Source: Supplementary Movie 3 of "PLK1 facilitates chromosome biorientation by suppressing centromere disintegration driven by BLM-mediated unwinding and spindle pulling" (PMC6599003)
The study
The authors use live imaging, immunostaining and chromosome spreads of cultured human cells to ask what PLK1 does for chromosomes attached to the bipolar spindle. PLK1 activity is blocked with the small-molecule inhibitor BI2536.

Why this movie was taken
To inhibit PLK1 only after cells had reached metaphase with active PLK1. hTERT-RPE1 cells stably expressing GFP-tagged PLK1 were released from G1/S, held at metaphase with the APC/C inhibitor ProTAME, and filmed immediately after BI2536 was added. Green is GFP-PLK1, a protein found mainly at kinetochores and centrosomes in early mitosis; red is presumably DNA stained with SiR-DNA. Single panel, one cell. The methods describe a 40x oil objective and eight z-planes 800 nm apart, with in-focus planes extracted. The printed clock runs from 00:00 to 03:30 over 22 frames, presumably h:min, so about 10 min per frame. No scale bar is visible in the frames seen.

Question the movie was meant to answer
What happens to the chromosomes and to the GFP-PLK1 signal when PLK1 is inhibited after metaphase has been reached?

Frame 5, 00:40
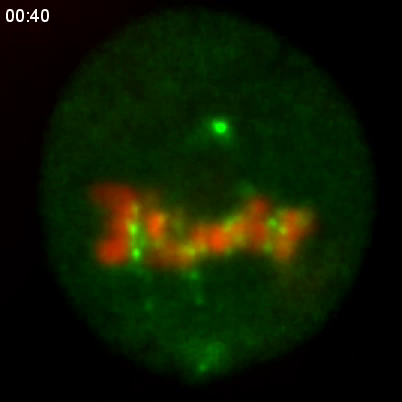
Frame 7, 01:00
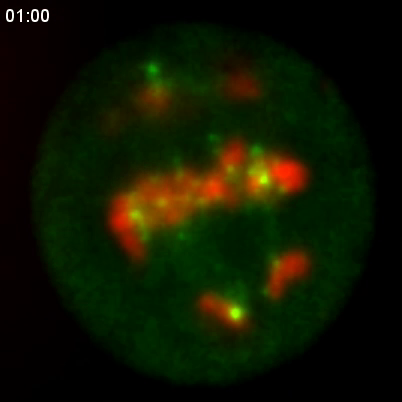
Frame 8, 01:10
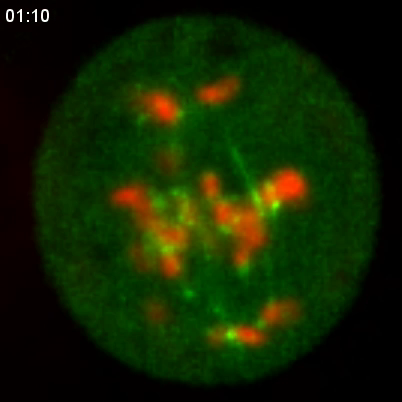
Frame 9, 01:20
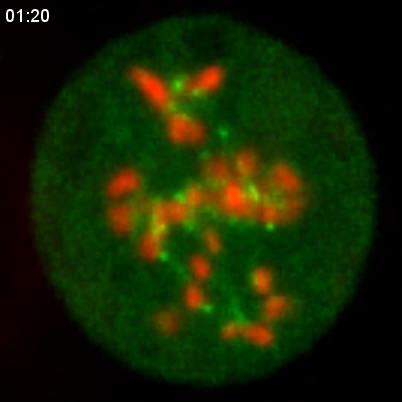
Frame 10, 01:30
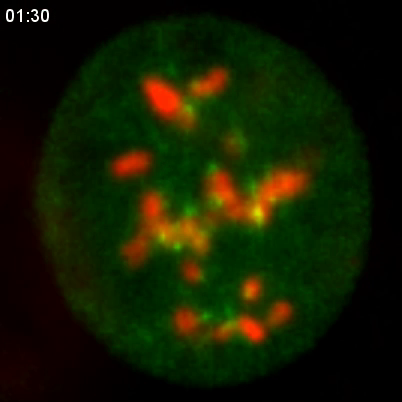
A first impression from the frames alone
GFP-PLK1 threads almost free of DNA stain leave the plate when the first chromosomes are lost. Seen: at 00:50 a faint curved PLK1 line runs from the plate past a displaced chromosome. At 01:10 a straight thread, brightest at its plate end, crosses more than a third of the pole-to-pole distance with no clear DNA stain. At 01:20 a shorter line ends near a DNA-poor PLK1 spot. Established: PLK1 binds PICH, which coats ultrafine DNA that dyes miss. Inference: centromere DNA could be unwound and drawn out by the spindle before anaphase, with PLK1 riding on it. The alternative is an unusually bright spindle fibre. The 00:50 line continues toward the centrosome, which also fits a fibre.

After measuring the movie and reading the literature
Threads from torn centromeres, already in the paper
When PLK1 is blocked in a cell whose chromosomes are already lined up, thin PLK1-coated threads with little DNA stain run out from the chromosome row as it falls apart; the authors already mark them with arrows in this very cell and identify such threads as pulled-out centromere DNA.

The reader saw thin GFP-PLK1 lines, nearly free of DNA stain, leaving the metaphase plate as the first chromosomes were lost after PLK1 inhibition, and guessed that they were centromere DNA drawn out by the spindle. The lines are real in the one treated cell, and they are the source paper's own result, printed from that same cell.

What the movie cannot do comes first. It carries no marker for PICH, centromere or tubulin, so it cannot tell a DNA thread from a PLK1-bearing fibre. No second treated GFP-PLK1 movie is available.

What is seen: five bright lines in four frames stand 24-53% above their flanks, more than every random cytoplasmic line in their frames and more than all 1005 pole-directed segments in the spindle of the ProTAME-only control, whose maximum is 19.4%. The 01:10 line is strongest, brightest at its plate end, with red near zero beyond the plate. Some of the description shrinks on measurement. The bright thread at 01:10 is about a fifth of the pole distance, not a third; its tail, and the 00:50 tail to the centrosome, do not exceed the cytoplasm null. The 01:20 line mostly overlaps chromosomes. A blind line filter exceeded the control in only 10 of 22 frames, one of them out of focus.

What is inferred: that these lines are DNA. The paper's fixed cells support this for the class. PLK1 threads appear in about 70% of treated cells and none in DMSO; 88 of 88 threads carry PICH, BLM and RPA; 171 of 171 reach a centromere. They do not follow tubulin, join centromeres to detached kinetochores, vanish with nocodazole or monastrol, and fall when PICH or BLM is removed. Most tests the reader proposed were thus done on fixed cells; I found no laser severing in the passages read.

Figure 8a puts arrows on the lines at 50', 70' and 80', and its legend calls them DNA threads revealed by GFP-PLK1. The Results cite Movies 2 and 3 for the same statement. The authors' commentary repeats it, and a 2025 paper extends the mechanism.

What remains is one caveat: the 00:50 line runs into the centrosome, which fits a fibre nearly as well as a thread, and the arrow alone does not settle it. Observation confirmed with the limits above, interpretation supported by the source, nothing new.

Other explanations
1. GFP-PLK1 on a bright kinetochore fibre. For: the 00:50 line bends into the centrosome, and faint PLK1 fibres exist near poles in the control (a check picture). Against: control spindle segments never exceed 19.4% (0 of 1005), while the bright lines are 24-53%; in fixed cells threads do not match tubulin. Not excluded, since the control has active PLK1 and inhibition could itself raise PLK1 on fibres. About 0.08 for 01:10, 0.35 for 00:50.
2. A row of kinetochores or a chromosome arm on edge. For: the 01:20 lines overlap red (means 84 and 60). Against: red near zero at 01:10 and 01:50. About 0.02 for 01:10, 0.3 for 01:20.
3. Noise, compression or display artefact. Against: all 5 bright lines exceed every null line in their frame. Under 0.01 for these; the two tails cannot be told from noise on this test.
4. Ordinary anaphase bridges between separated sisters. Against: 0/90 BI2536 spreads had separated sisters. About 0.02.

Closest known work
PMC6599003 (source, opened): nearest; same cell, same lines, same reading. Left as new: nothing but the contrast measurements.
PMC6816413 (opened): authors' commentary; same claim that PICH/BLM unwind centromere chromatin into threads that the spindle pulls out.
PMC12373852 (opened): 2025 follow-up on BLM-TOP3A and CDK1/PLK1 restraint of centromere unwinding, with RPA threads as readout; the passages read show no live PLK1 threads.
PMC3401297 (opened): PICH-coated, dye-poor threads, but in anaphase; PLK1 inhibition spread PICH over arms in prometaphase.
PMC3338505 (not opened; abstract): PICH and BLM at centromeres before anaphase.

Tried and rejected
A check failed (missing module). A check, a first line-versus-null test, returned no output and was rewritten as a check. The whole-frame filter exceeds the control maximum in only 10 of 22 frames and also responds in out-of-focus frame 4, so it is weak support; a check replaced it as the spindle control. Alignment with the pole was rejected as a way to tell thread from fibre: both follow the spindle axis.

